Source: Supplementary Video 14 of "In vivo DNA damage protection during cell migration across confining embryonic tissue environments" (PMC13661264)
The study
The authors film neural crest cells moving between the tissues of living, anaesthetised zebrafish embryos, and ask how the cells and their nuclei cope with narrow spaces. LaminB2 is a protein of the nuclear lamina, the layer lining the nuclear envelope.

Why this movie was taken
It is part of the test of LaminB2 function. One-cell embryos were injected with a control morpholino (left) or a translation-blocking LaminB2 morpholino (right), 4 ng each. Both are Sox10::KalTA4;UAS-nls-emGFP, so neural crest cells carry a nuclear-localised GFP, shown in grey; other tissues are unlabelled. The view is the mid trunk, anterior left, dorsal up. Labels mark premigratory neural crest at the top and migratory neural crest below. Each frame is a maximum projection of a confocal stack. The clock is in hours:minutes and reads 07:33 at the end; this series' frame interval is not stated (1–3 min is given for such imaging). Scale bar 20 µm.

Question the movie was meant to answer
Does lowering LaminB2 change how mid-trunk neural crest cells migrate, or how their nuclei look and behave over time?

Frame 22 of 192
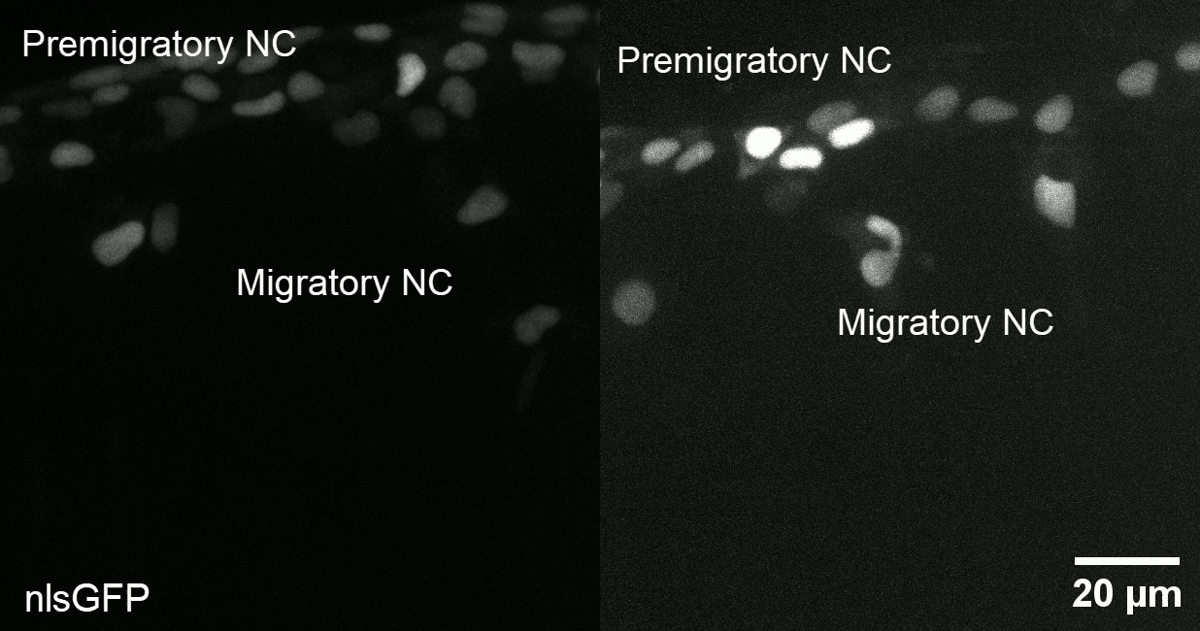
Trunk neural crest cells are leaving the dorsal neural tube and moving ventrally, in both embryos. In zebrafish mid trunk, the early route is known to run medially, between the somites and the neural tube and notochord, which are unlabelled here. The cytoplasm can thin to pass such gaps, but the nucleus is bulky and relatively stiff, so it must deform. The lamina supports the envelope and helps set how the nucleus bends and recovers; lowering LaminB2 tests whether crest cells need that support. The nlsGFP reports nuclear shape and position, not lamin itself, and its uneven brightness probably reflects variable Gal4-driven expression.

Premigratory nuclei form a dorsal row of mostly smooth ovals in both embryos, so reduced LaminB2 has not grossly distorted resting nuclei. Below them, a few control cells have entered the path, most with compact nuclei, though the most ventral is indented, with a thin, faint streak beneath it. In the morphant, one migrating nucleus is bent into a hook, two lobes joined by a narrow neck, as if squeezed around or between tissues. The continuous neck favours one nucleus over two overlapping in projection. Its neighbours are rounded or angular, so this single shape cannot yet be attributed to LaminB2 loss; whether it recovers will be informative.

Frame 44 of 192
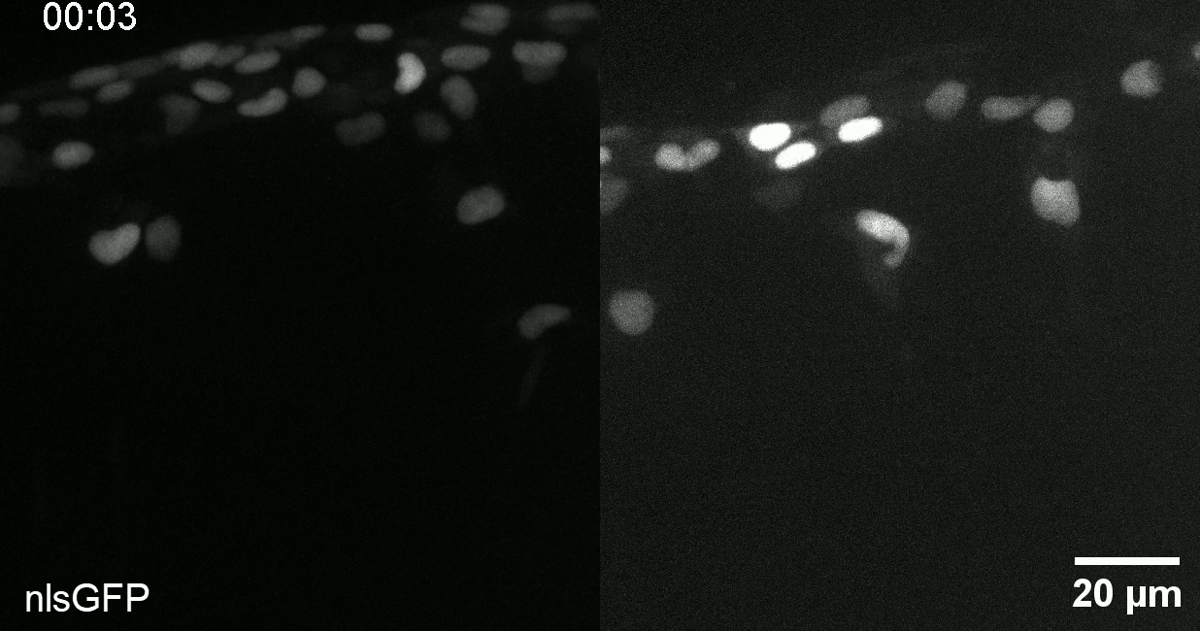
The hooked morphant nucleus is changing shape within minutes: its bulk has shifted back dorsally. The large ventral lobe has shrunk to a thin, curved tail while the dorsal lobe has filled out, as if nuclear contents passed back through the neck. The clock reads only 00:03, so this nucleus is highly deformable, though rotation within the projected stack could contribute. A faint haze now extends ventrally beyond the tail, probably a cytoplasmic process holding a little nlsGFP. If so, the cell still reaches along the path while its nucleus retreats from it. The haze alone does not show envelope rupture, because some reporter normally lies in the cytoplasm.

Control nuclei bend too, but less: the most ventral one goes from notched to bean-shaped above its persistent streak. Neither group has advanced appreciably. The difference so far is in degree and rests on one morphant cell, so a LaminB2 effect remains unproven.

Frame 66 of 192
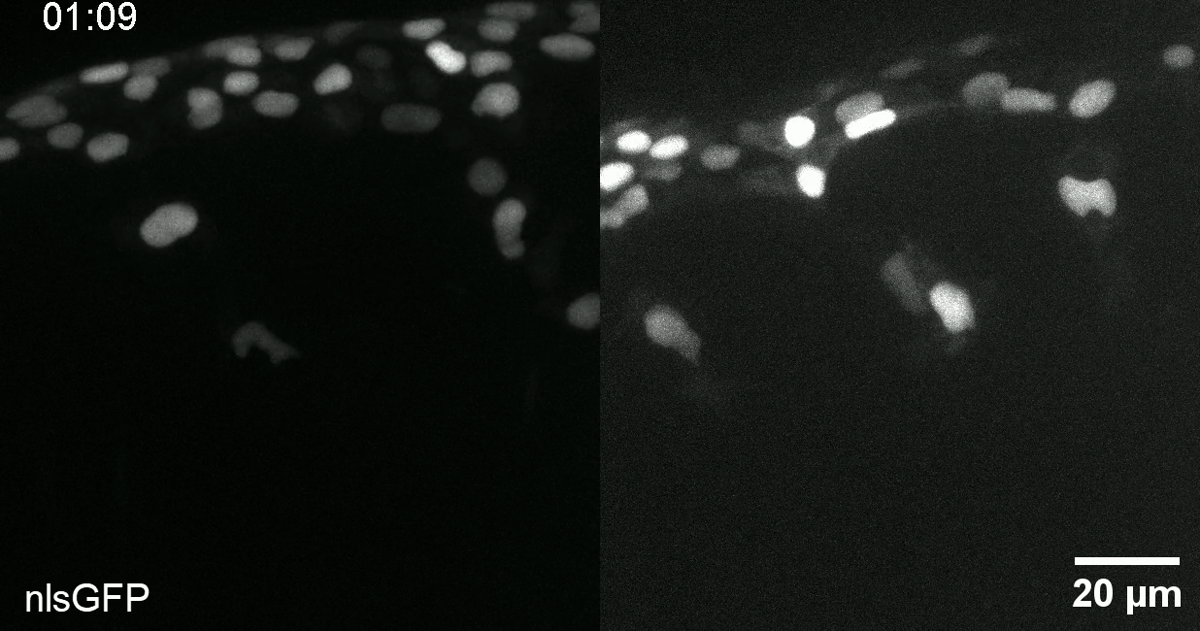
Crest nuclei are now moving through the ventral path, changing shape repeatedly, in both embryos. In the control, the dimmer of the paired cells leaves its neighbour and advances roughly 20 µm ventrally, mostly after 00:36. Its nucleus narrows, becomes two-lobed and then crumples into a jagged, bent shape, probably as the cell pulls it through tight or uneven tissue gaps. Strong deformation therefore does not require LaminB2 loss.

The hooked morphant nucleus did not keep retreating. Its bulk is ventral again by 00:09, but it bends back into a hook or C around 00:18 and 00:33, so its contents shuttle both ways before it moves on. It then straightens into a rod by 00:48, becomes two-lobed once more at 00:57, and is compact by 01:09, farther along the path, perhaps after meeting successive constrictions. A dim follower leaves the dorsal row and catches up with it, while the anterior round nucleus only now tapers ventrally, toward a faint patch of cytoplasm already lying ahead of it. The posterior morphant nucleus stays notched and hardly advances, so deformation alone does not ensure passage.

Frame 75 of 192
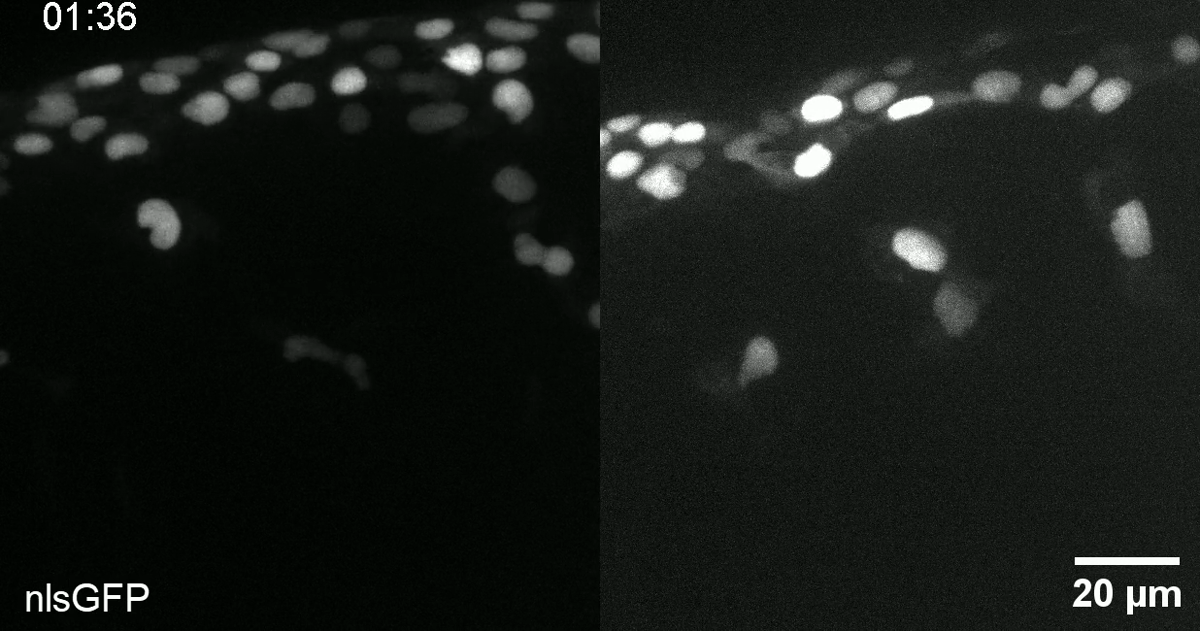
Crest cells' movement along the path proves reversible: the leading morphant cell backs up while its follower passes it. Between 01:12 and 01:24 the bright nucleus draws out into a rod about 15 µm long beside the dim one and shifts about 12 µm dorsally and anteriorly, as the dim nucleus slides beneath it, mainly posteriorly, reaching about 10 µm from its start by 01:33. The bright nucleus then shortens, briefly turns angular and is a smooth oval by 01:36, so it again recovers from a severe squeeze. Contact between the cells may trigger the exchange, but membranes are not labelled; followers are known to overtake one another in normal zebrafish trunk crest chains [PMC4893160]. The anterior morphant nucleus jumps ventrally by 01:12, then slows. The posterior one loses its notch and advances about 10 µm, so its stall was temporary.

Control nuclei deform as strongly. The most ventral stretches into lobes joined by a thin bridge while edging posteriorly, and the cell above it becomes C-shaped with little advance. A posterior bilobed nucleus becomes two rounded bodies, either linked lobes or daughters; no mitosis is evident.

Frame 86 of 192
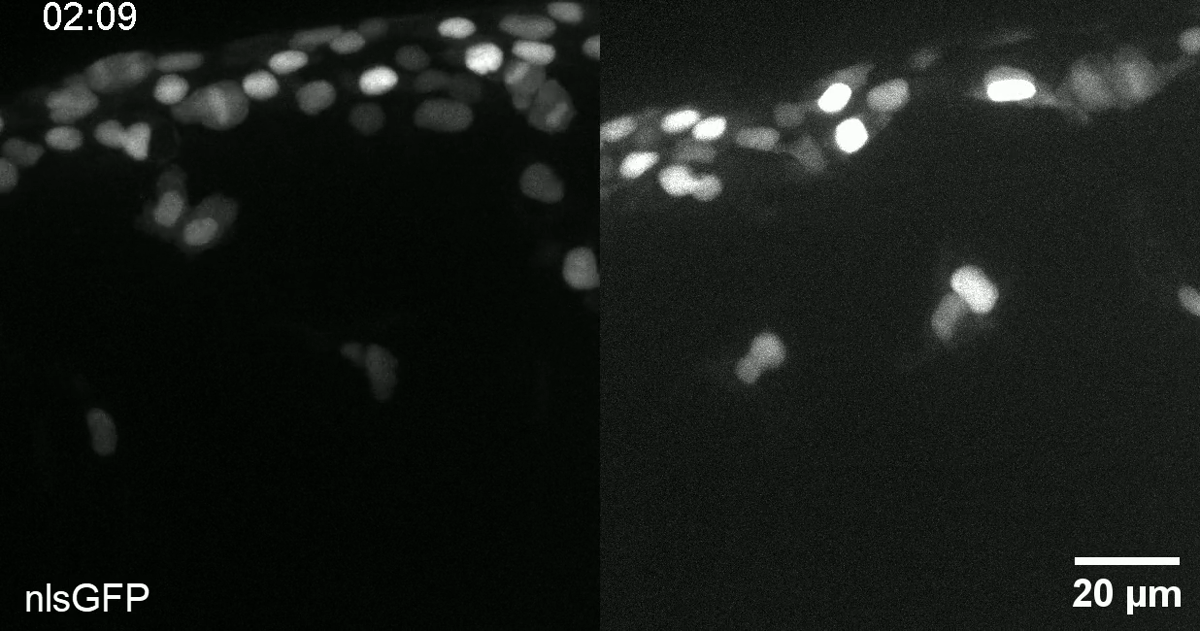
A migrating control crest cell pauses to divide. Its C-shaped nucleus releases nlsGFP into the cytoplasm by 01:48, revealing a cell body with pointed processes. A bright plate, probably reporter retained on chromosomes, forms by 01:54, separates around 02:03, and gives two nuclei by 02:09. The sequence identifies mitotic envelope breakdown rather than confinement rupture, and nuclear import has probably resumed. Three control cells in the dorsal row enter mitosis too: two show plates by 02:06–02:09, and the posterior one has split by 02:09. Two posterior morphant cells in the dorsal row enlarge and turn diffuse by 02:03–02:09, probably entering mitosis.

A new control cell enters anteriorly front first: its faint cytoplasm is visible by 01:36, its nucleus follows by 01:45, and the nucleus then descends about 10 µm. The posterior paired bodies become one rounded nucleus by 01:48, favouring linked lobes over daughters. The most ventral nucleus gathers most of its bulk into its posterior lobe, as if pulled through a constriction.

In the morphant, the bright nucleus turns angular, resumes ventral movement and meets its slower neighbour. The posterior nucleus moves toward the field edge, but the anterior one becomes two-lobed without advancing. Reduced LaminB2 still permits deformation and recovery.

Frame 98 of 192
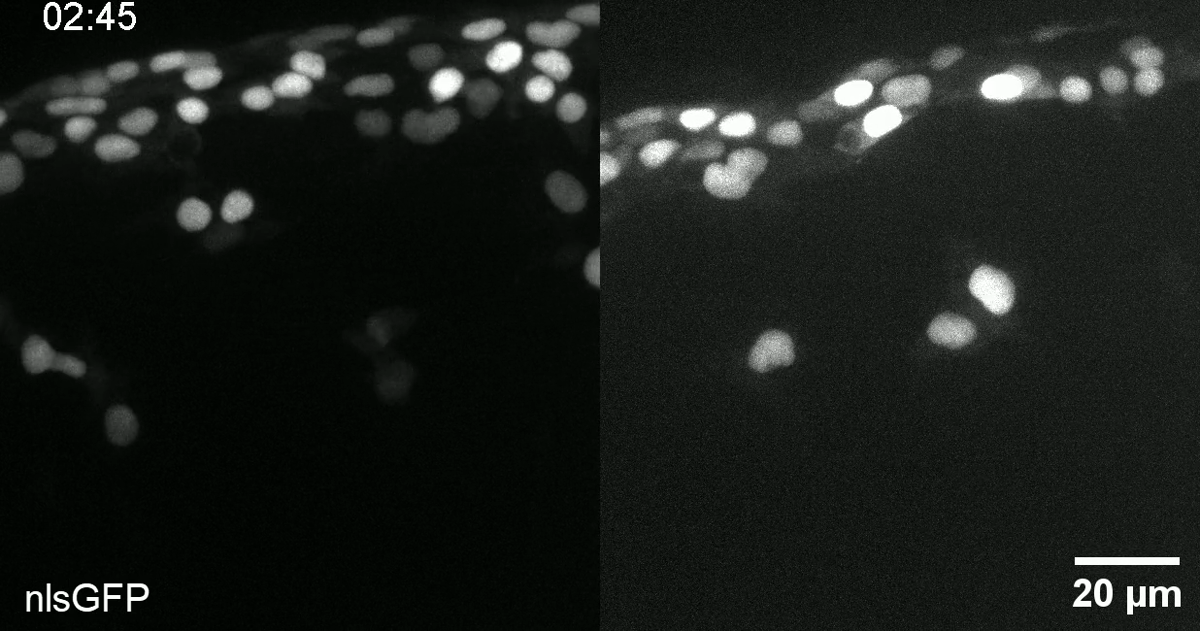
Both embryos now complete divisions. The control daughters round up and brighten by 02:15, then stay close together without resuming migration, confirming that their re-formed nuclei import nlsGFP. In the morphant's posterior dorsal row, the two enlarged, diffuse cells are replaced from 02:21 onward by a group of small, compact nuclei, four by 02:45. Both cells have therefore probably divided, suggesting that reduced LaminB2 still permits nuclear reassembly.

In the control path, the posterior bilobed nucleus first draws its lobes together, then loses its outline between 02:21 and 02:24, when nlsGFP fills a branched cell body. The cell rounds up and becomes two dim hazes by 02:45. Mitotic envelope breakdown is likely, but rupture or movement in depth remains possible without a clear chromosome plate. A second control nucleus enters anteriorly and narrows into a dumbbell.

Morphant migrating cells barely advance. The anterior nucleus fills in its waist, then notches again, while the dim nucleus changes from elongated to triangular to a transverse oval as it separates from its bright neighbour. A large morphant nucleus below the dorsal row turns jagged, smooths by 02:33, then indents again without descending. Deformation thus continues without net progress.

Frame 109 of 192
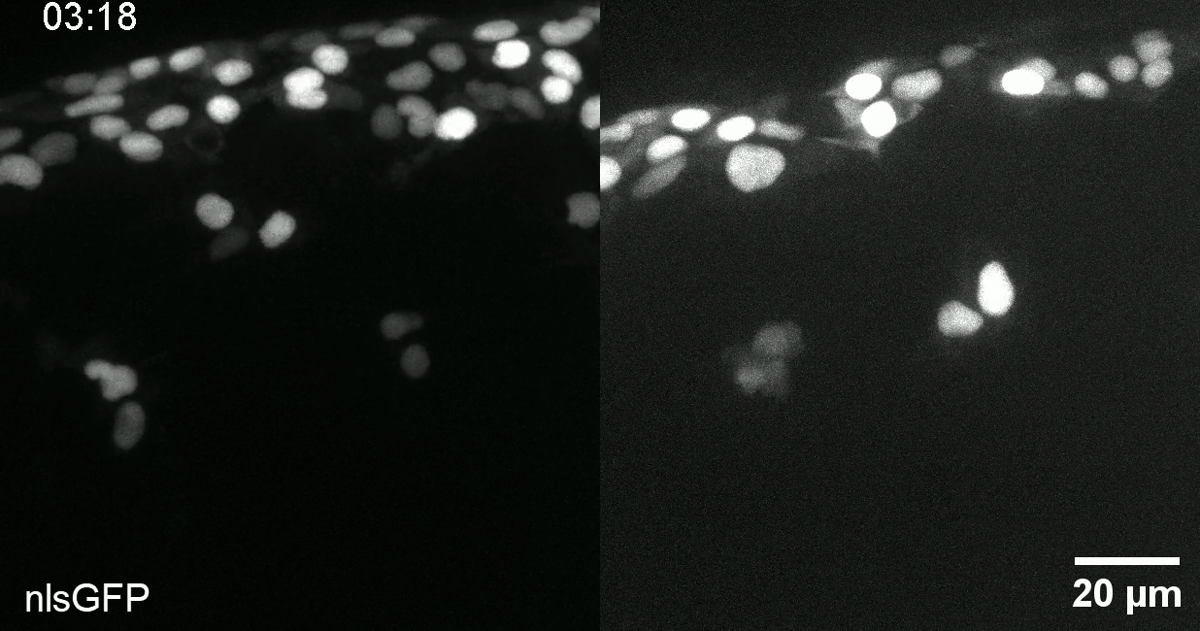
Both embryos now show migrating crest cells dividing within the path. In the control, the two dim hazes condense into two compact nuclei by 02:51 and stay that way, so the earlier loss of outline was almost certainly mitosis rather than rupture. The anterior morphant cell follows a similar course: its notched nucleus becomes two-lobed at 03:00 as a ventral process appears, loses its boundary by 03:03 while nlsGFP fills the cell body, and two dim bodies appear by 03:18. Division is likely, although no chromosome plate is resolved and rupture is not excluded until discrete nuclei return.

The earlier control daughters stay paired until 03:12, then the posterior one moves off ventrally by about 7 µm, its first clear displacement in the hour since division; whether it will keep going is not yet shown. The control dumbbell nucleus advances about 10 µm and bunches into lobes against its ventral neighbour, probably as its rear is drawn forward.

The morphant pair regains contact without net advance. The large nucleus below the dorsal row loses its notch and rounds up, again recovering despite LaminB2 reduction.

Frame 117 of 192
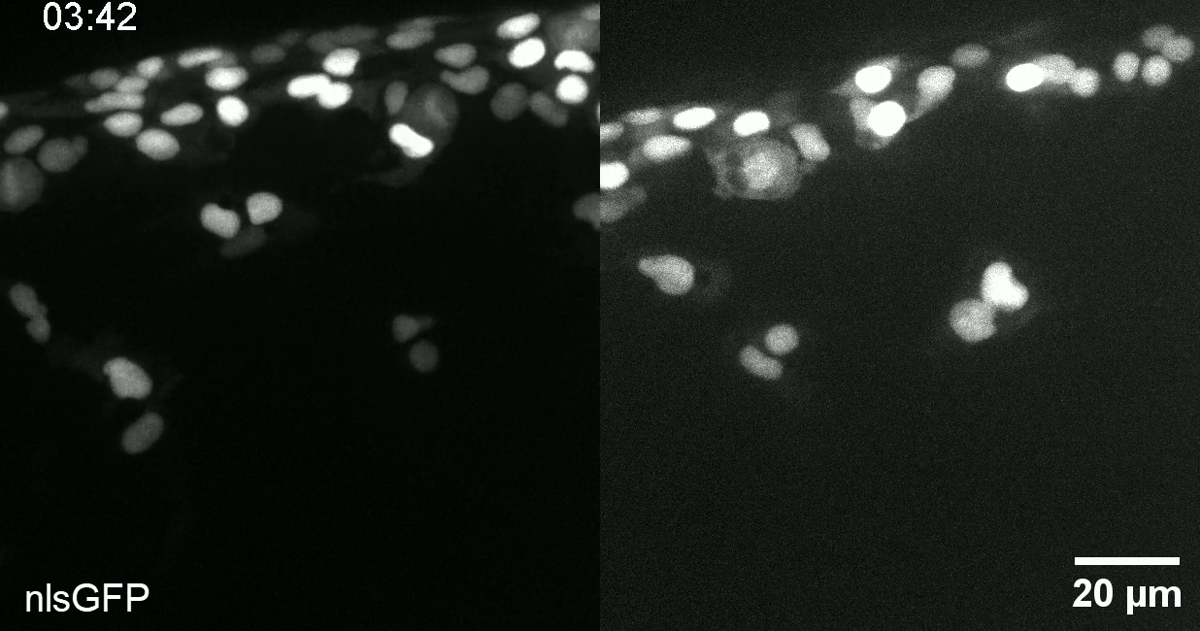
The anterior morphant cell has completed mitosis: its two dim bodies sharpen by 03:27 and remain discrete nuclei, so its earlier loss of outline was division rather than rupture. Reduced LaminB2 therefore permits nuclear reassembly in the path. The large morphant nucleus below the dorsal row now leaks nlsGFP into a rough-edged cell body from about 03:33, while its centre stays bright. Mitotic entry is likely, but rupture is not excluded.

In the control's posterior dorsal row, a bright cell sends a faint process ventrally; its nucleus narrows, becomes lobed and folds by 03:39, then draws back dorsally. Its neighbour swells, turns diffuse and shows a faint plate, so mitotic rounding may also be compressing it.

The posterior control daughter returns to its sister, so its earlier departure was not sustained migration. The control dumbbell nucleus recovers to an oval. New cells enter anteriorly in both embryos, the morphant's nucleus behind a faint process. The morphant pair deforms without net advance.

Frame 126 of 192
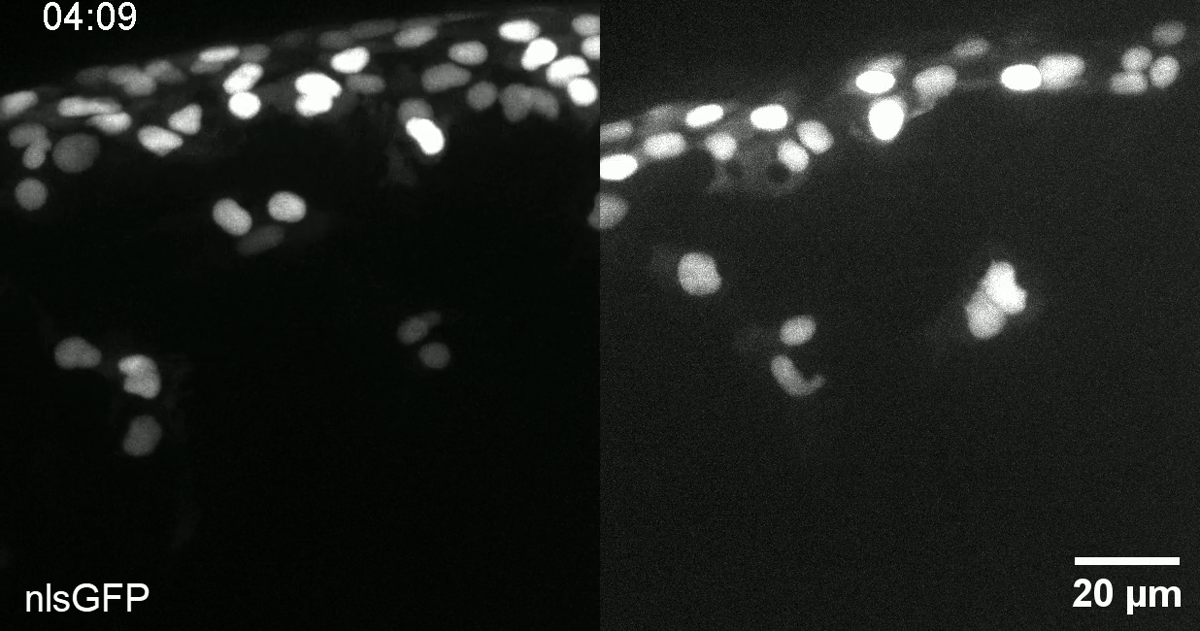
The large morphant cell below the dorsal row completes mitosis: its chromosomes form a plate by 03:48, separate at 03:54, and yield two compact nuclei at opposite sides by 04:09, while residual cytoplasmic nlsGFP fades. The earlier reporter release was therefore mitotic, not rupture, and a second morphant cell outside the dorsal row has rebuilt its nuclei.

Morphant daughters can also deform soon after division. The ventral anterior daughter moves about 6 µm posteriorly and ventrally after 04:00, as its nucleus draws into a rod and then a hook with a thin tail, probably dragged through a tight gap. The newly entered anterior cell loses its nuclear beak by 03:48 and advances about 6 µm; the bright pair presses together without progress.

In control, the anterior entrant squeezes in about 12 µm, and its narrow, two-lobed nucleus fills out, while its neighbour's nucleus becomes notched again. The folded dorsal nucleus straightens as the adjacent mitotic cell gives way to two dim nuclei, consistent with relieved compression. Both groups still deform and recover.

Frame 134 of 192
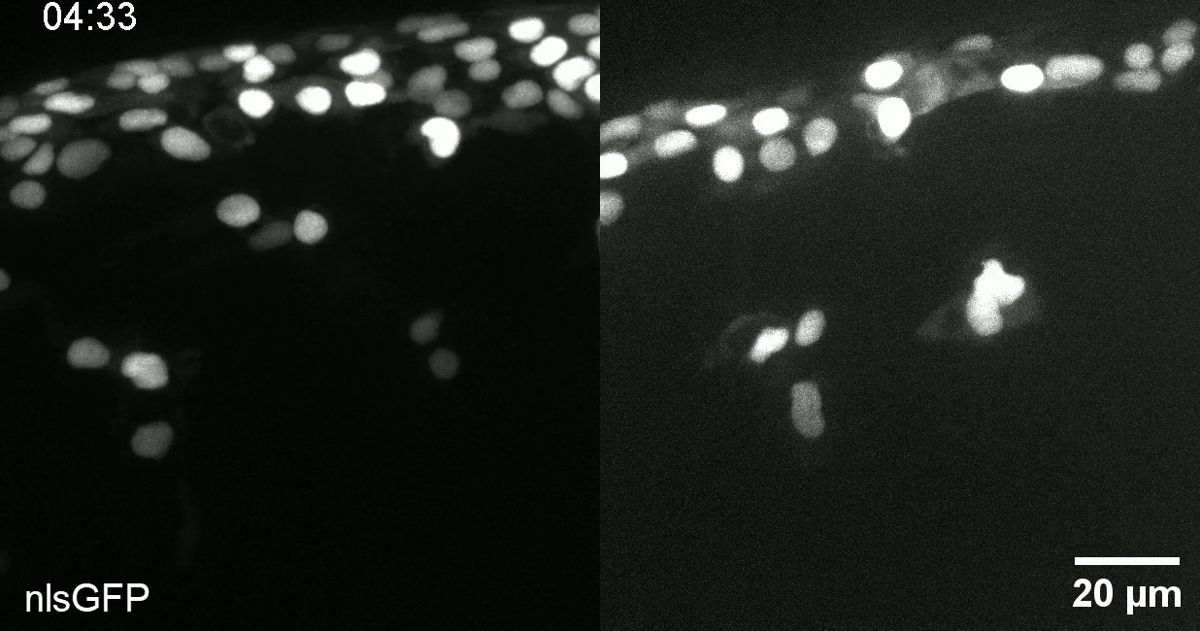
A morphant crest cell drives its nucleus through what is probably a tight gap. The anterior entrant's smooth nucleus roughens at 04:12, is drawn into beads on a thin thread by 04:18, and regathers beside the daughter pair by 04:21, about 16 µm further along the path. A faint ring of cytoplasm lags behind and shrinks toward the nucleus by 04:33, suggesting that the nucleus leads and the rear retracts later. The reporter stays mostly nuclear, arguing against lasting rupture, though brief leakage cannot be excluded. Reduced LaminB2 thus still allows rapid, extreme deformation and recovery.

The ventral morphant daughter's hook retracts, re-forms and fills into a notched rod, advancing about 7 µm. The posterior pair becomes more lobed without advancing, despite faint processes. Dorsally, the recent daughters clear their cytoplasmic reporter, while another nucleus turns diffuse, probably entering mitosis.

Control nuclei deform more mildly here: one daughter notches, tapers and rounds again, while its sister slips about 6 µm past a dim neighbour. One such passage does not establish a LaminB2 effect.

